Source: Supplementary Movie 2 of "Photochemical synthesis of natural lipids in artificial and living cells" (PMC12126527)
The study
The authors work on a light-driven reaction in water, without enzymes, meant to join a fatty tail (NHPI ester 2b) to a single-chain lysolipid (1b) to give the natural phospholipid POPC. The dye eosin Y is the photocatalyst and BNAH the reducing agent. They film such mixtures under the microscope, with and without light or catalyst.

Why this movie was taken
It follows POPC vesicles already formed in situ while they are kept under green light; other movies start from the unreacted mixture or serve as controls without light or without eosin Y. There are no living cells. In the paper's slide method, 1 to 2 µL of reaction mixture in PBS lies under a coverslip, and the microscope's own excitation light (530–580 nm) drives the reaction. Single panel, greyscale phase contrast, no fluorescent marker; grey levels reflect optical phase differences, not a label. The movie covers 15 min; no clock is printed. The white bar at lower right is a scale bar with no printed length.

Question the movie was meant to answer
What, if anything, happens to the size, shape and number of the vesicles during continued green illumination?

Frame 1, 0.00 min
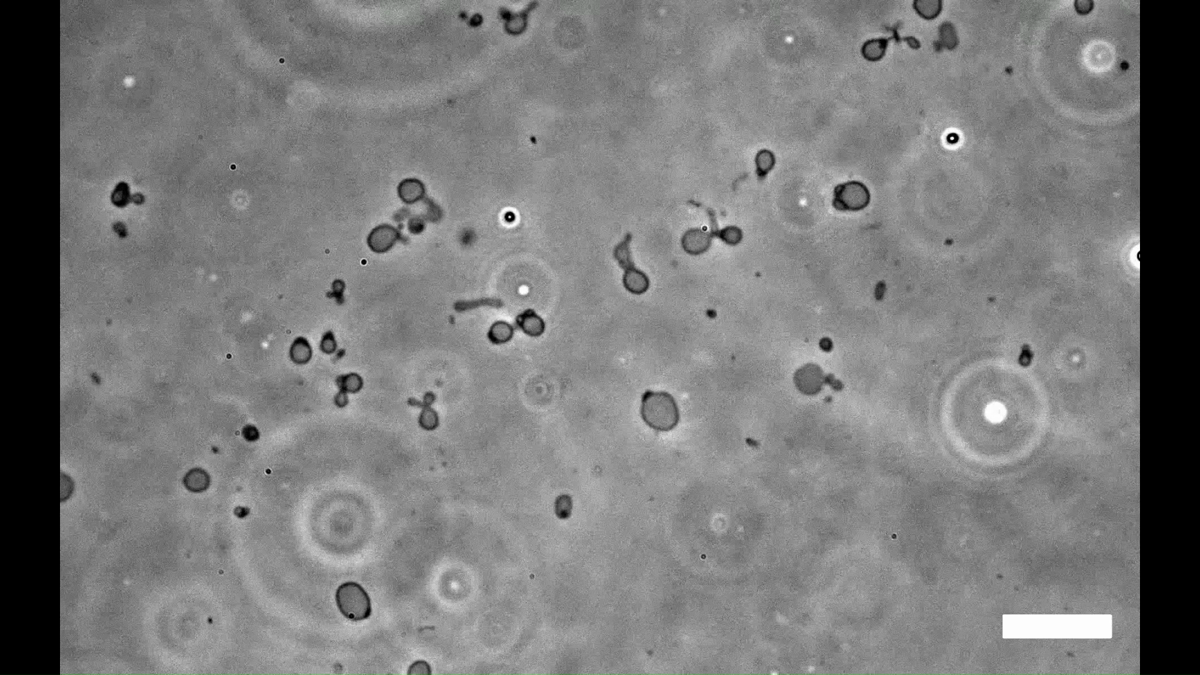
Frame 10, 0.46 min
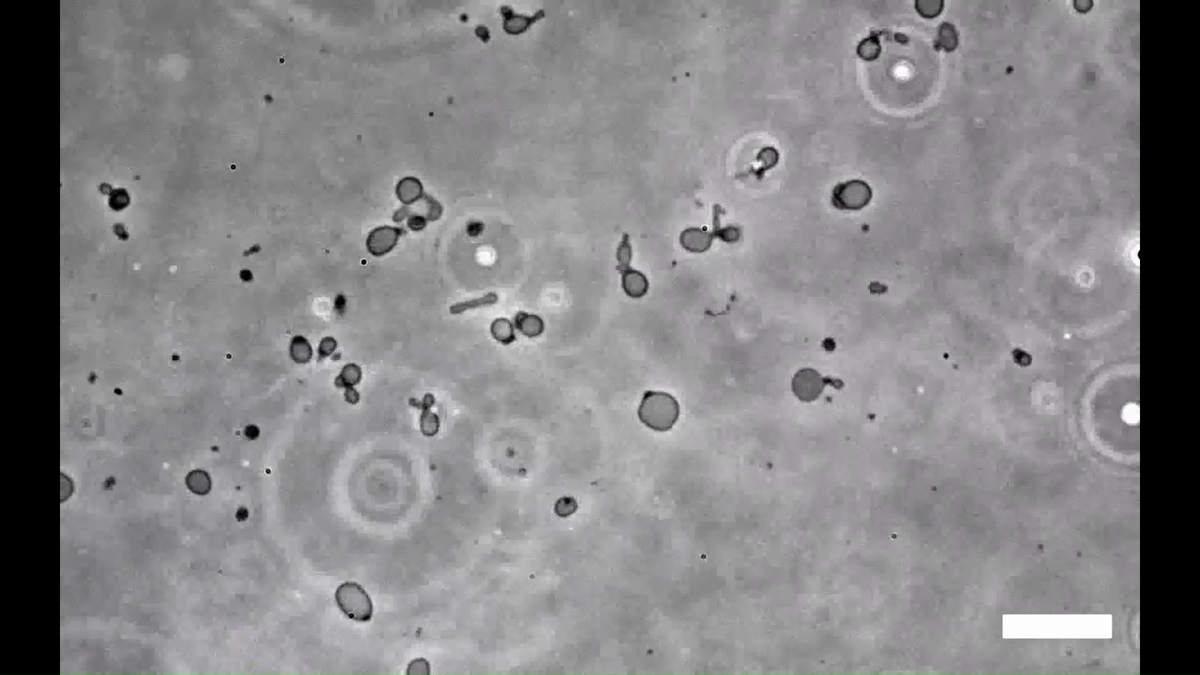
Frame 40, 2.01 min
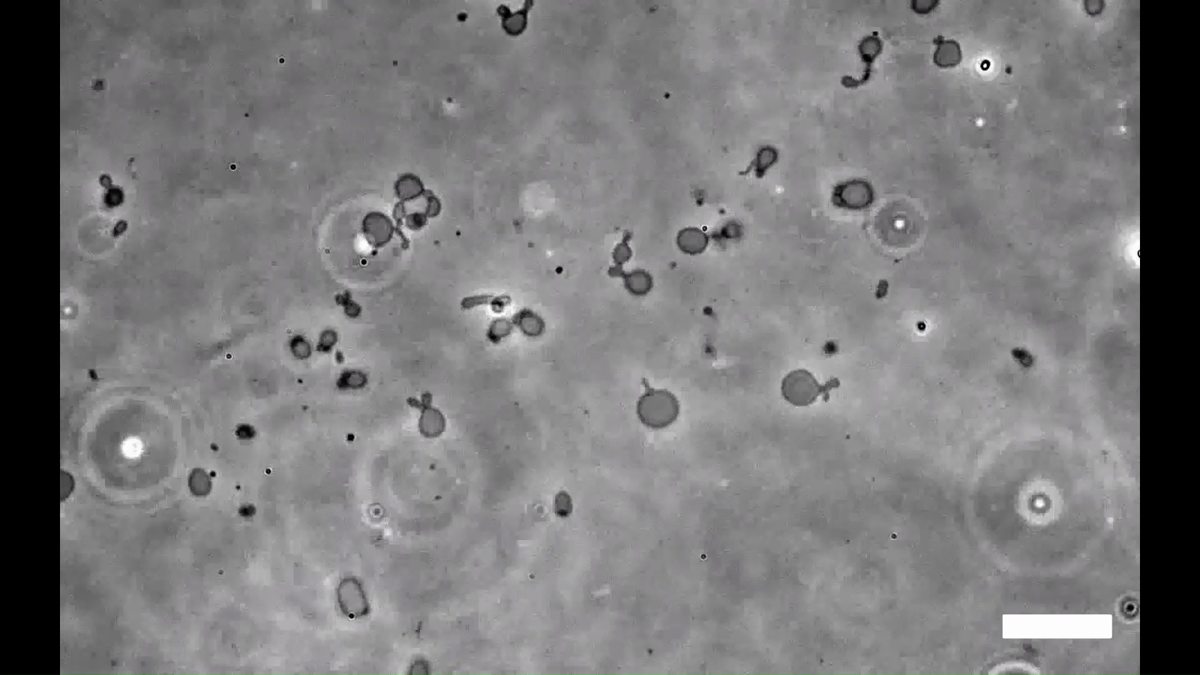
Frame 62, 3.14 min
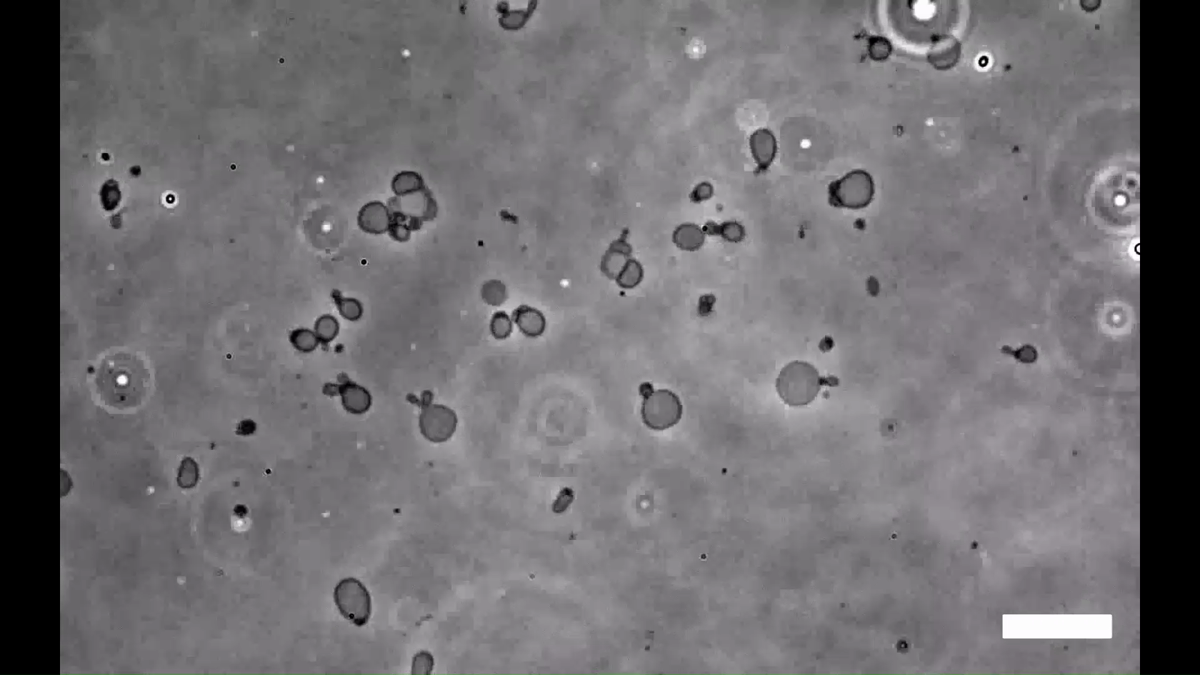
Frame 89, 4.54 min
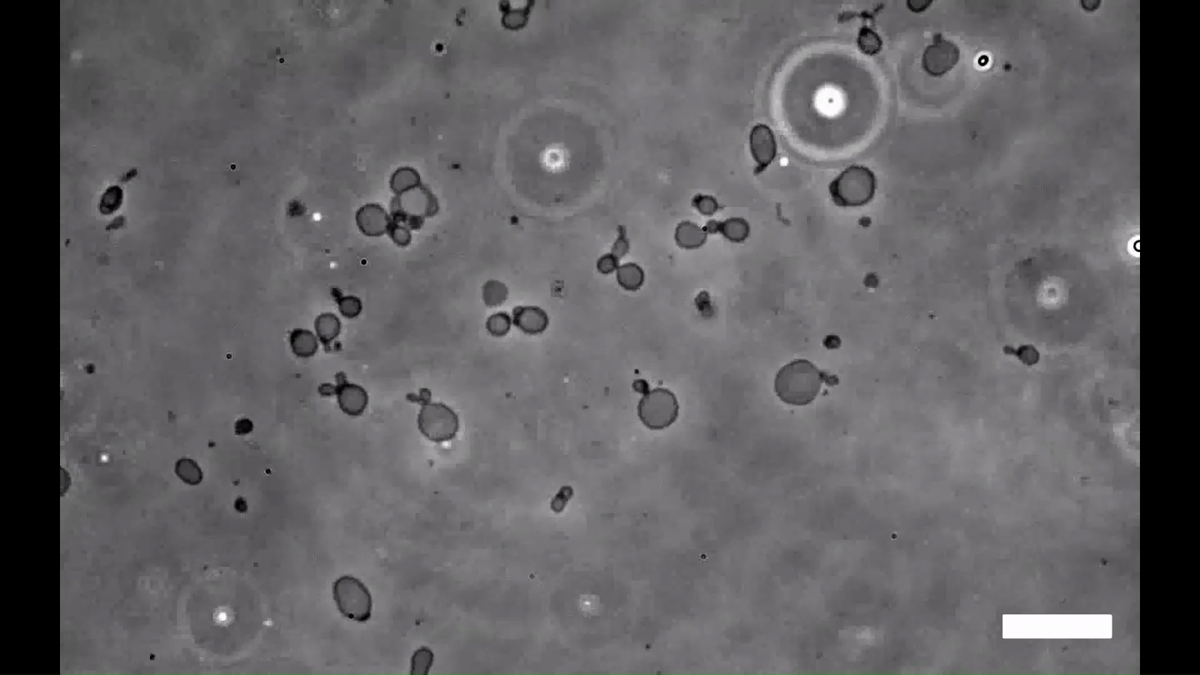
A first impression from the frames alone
A vesicle goes from round to oval to narrow rod while its neighbours inflate. The lower-left vesicle looks round in nearly every sampled view up to about 1.7 min, then is mostly oval from about 3.1 min, and is distinctly narrow in many late views, ending as a thin rod. The notes explain its round views as end-on tumbling. Tumbling explains single round views (for example 8.09 and 11.55 min) but fits less well with a run of round views early and progressively narrower ones late. Inference: its membrane area rose faster than its volume, or it lost water, so its reduced volume fell. That is the opposite of the large budded vesicles, which gained both. The same light and chemistry may therefore send vesicles down two routes, inflation or elongation, perhaps set by water permeability, lamellarity or trapped solute. It is established that area growth without matching volume gives prolate and tubular shapes.

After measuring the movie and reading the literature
A floppy vesicle lengthens while neighbours swell
Under green light one small free lipid vesicle changes from nearly round to a soft, wobbling oval-to-rod shape without a larger outline; it is the only one of three free vesicles tracked that stays so, the cause is untested, and much of the change falls across an apparent gap in the recording.

What could not be tested comes first: no movie of this paper shows membranes in 3D or varies osmolarity, so the cause of the change, true volume and lamellarity are all unknown. Of three free vesicles tracked, only the target lengthened at constant outline and stayed that way; one lengthened and then returned to a rounder shape, and one mainly grew.

For the target the change is real. It starts as a soft, nearly round body (about 5.3 by 4.4 um, aspect ratio 1.2, never above 1.5 in 39 frames) and becomes longer and narrower (about 6.4 by 3.8 um, ratio about 1.7), with a nearly constant outline. Its narrowest widths fall from about 22 to 17-18 pixels. A tumbling rigid rod keeps its width and varies more in outline. Equally sharp frames, three thresholds and blurring agree.

The described course needs correcting. Much of the change falls between frames 61 and 62, where neighbours jump in size at unchanged magnification; I infer an unrecorded interval. After it length still drifts up, but from frame 100 to 220 width and aspect ratio have no significant trend. The final 'thin rod' is one pose of a wobbling vesicle.

The best reading for this vesicle is slack membrane: about 4% excess area would lower reduced volume from 0.99 to 0.93. A size-matched free vesicle in the dark kept its shape (1 of 1). Against a general light effect, small vesicles in lit Movie 3 stayed round, and the main-movie population shows no lasting shift. Volume loss is not shown, because the unseen dimension fluctuates.

The 'two routes' idea is weak: one vesicle more than doubled its outline and lengthened together, then partly rounded.

The paper itself prints this field at 15 and 30 min in Supplementary Fig. 9B,C, with the target round-ish and then rod-like, without comment. It reports tubulation and budding in words, pictures a filament that later rounds up, and tells reviewers it has no evidence for novel shapes. Sphere-to-prolate change with 4-5% area gain under light, synthesis raising area without volume and elongation by lipid addition are in print. This is an ordinary example of known vesicle physics. The apparent gap may matter to anyone measuring growth rates from the movie.

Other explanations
1. Rigid body tumbling in 3D (<3%). It predicts constant width and an outline that shrinks when foreshortened. Width fell, and outline varies only 2-5% against 16% simulated; 39 early views all below AR 1.5 would be essentially impossible if orientations are random and independent.

2. Focus or threshold artefact (<5%). Present in equally sharp frames, three thresholds, and after blur. Frames 40-61 and 236-279 are defocused and should not be used.

3. A flattened vesicle seen face-on early and on edge later, with no fall in reduced volume (about 15%). The near-round late views and unseen thickness keep it open; a change at the gap could include reorientation. Only 3D imaging decides.

4. No net trend, only slow shape switching of an already slack vesicle (about 10%). For: the step at the gap, and smallrod's reversal. Against: no early frame reaches the late widths.

5. Cause, given a real fall: membrane gain, water loss or photo-oxidation/spontaneous curvature cannot be ranked from outlines. Neighbours swelled (912 to 1745 px2 in one), which speaks against uniform osmotic shrinkage but does not exclude unequal permeability.

6. 'Two routes' set by permeability, lamellarity or solute (about 10%). Counter-example: the upper vesicle both grew (469 to 1216 px2) and lengthened (AR 1.50 to 2.03), then partly rounded (1.67).

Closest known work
Nearest, opened: PMC6096984. Light makes fluctuating quasi-spherical vesicles prolate through about 4-5% membrane area gain, reversibly. Same shape path and size of area change; differs in using an azobenzene photoswitch.
PMC12113545 (opened): model and review; lipid addition 'can result in elongated, non-spherical vesicles', and it cites unilamellar vesicles lengthening while multilamellar ones form tubes. Same split-fate idea; differs as simulation.
PMC6336860 (opened): in situ phospholipid synthesis raised surface area but not volume, then budding. Differs: copper chemistry; non-spherical vesicles excluded.
PMC9224789 (opened): review of sphere-prolate-pear routes and reduced volume.
PMC10690792, PMC6336818: title and abstract opening only.
Left as new: only per-frame numbers for one vesicle in this photoredox system, and the apparent gap in the movie.

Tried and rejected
Rigid tumbling: rejected. Defocus and threshold: rejected for the target. Zoom change at the gap: rejected. Absolute volume loss: not derivable. Interior darkness as a volume gauge: inconclusive. General effect on small vesicles: not supported; Movie 3 stays round and the main-movie population shows no lasting shift (crude detection, mixed objects, 2-7 per frame). Tracks of three budded vesicles (big1-3) jumped to their buds and were not used. Movie 3 tube segmentation was fragmentary, used only qualitatively. Gap of 100-250 frames is an extrapolation from growth rates that themselves vary, and one of three early rates was negative. Dark Movie 6 vesicle: outline fell slightly (rho -0.31), shape did not.

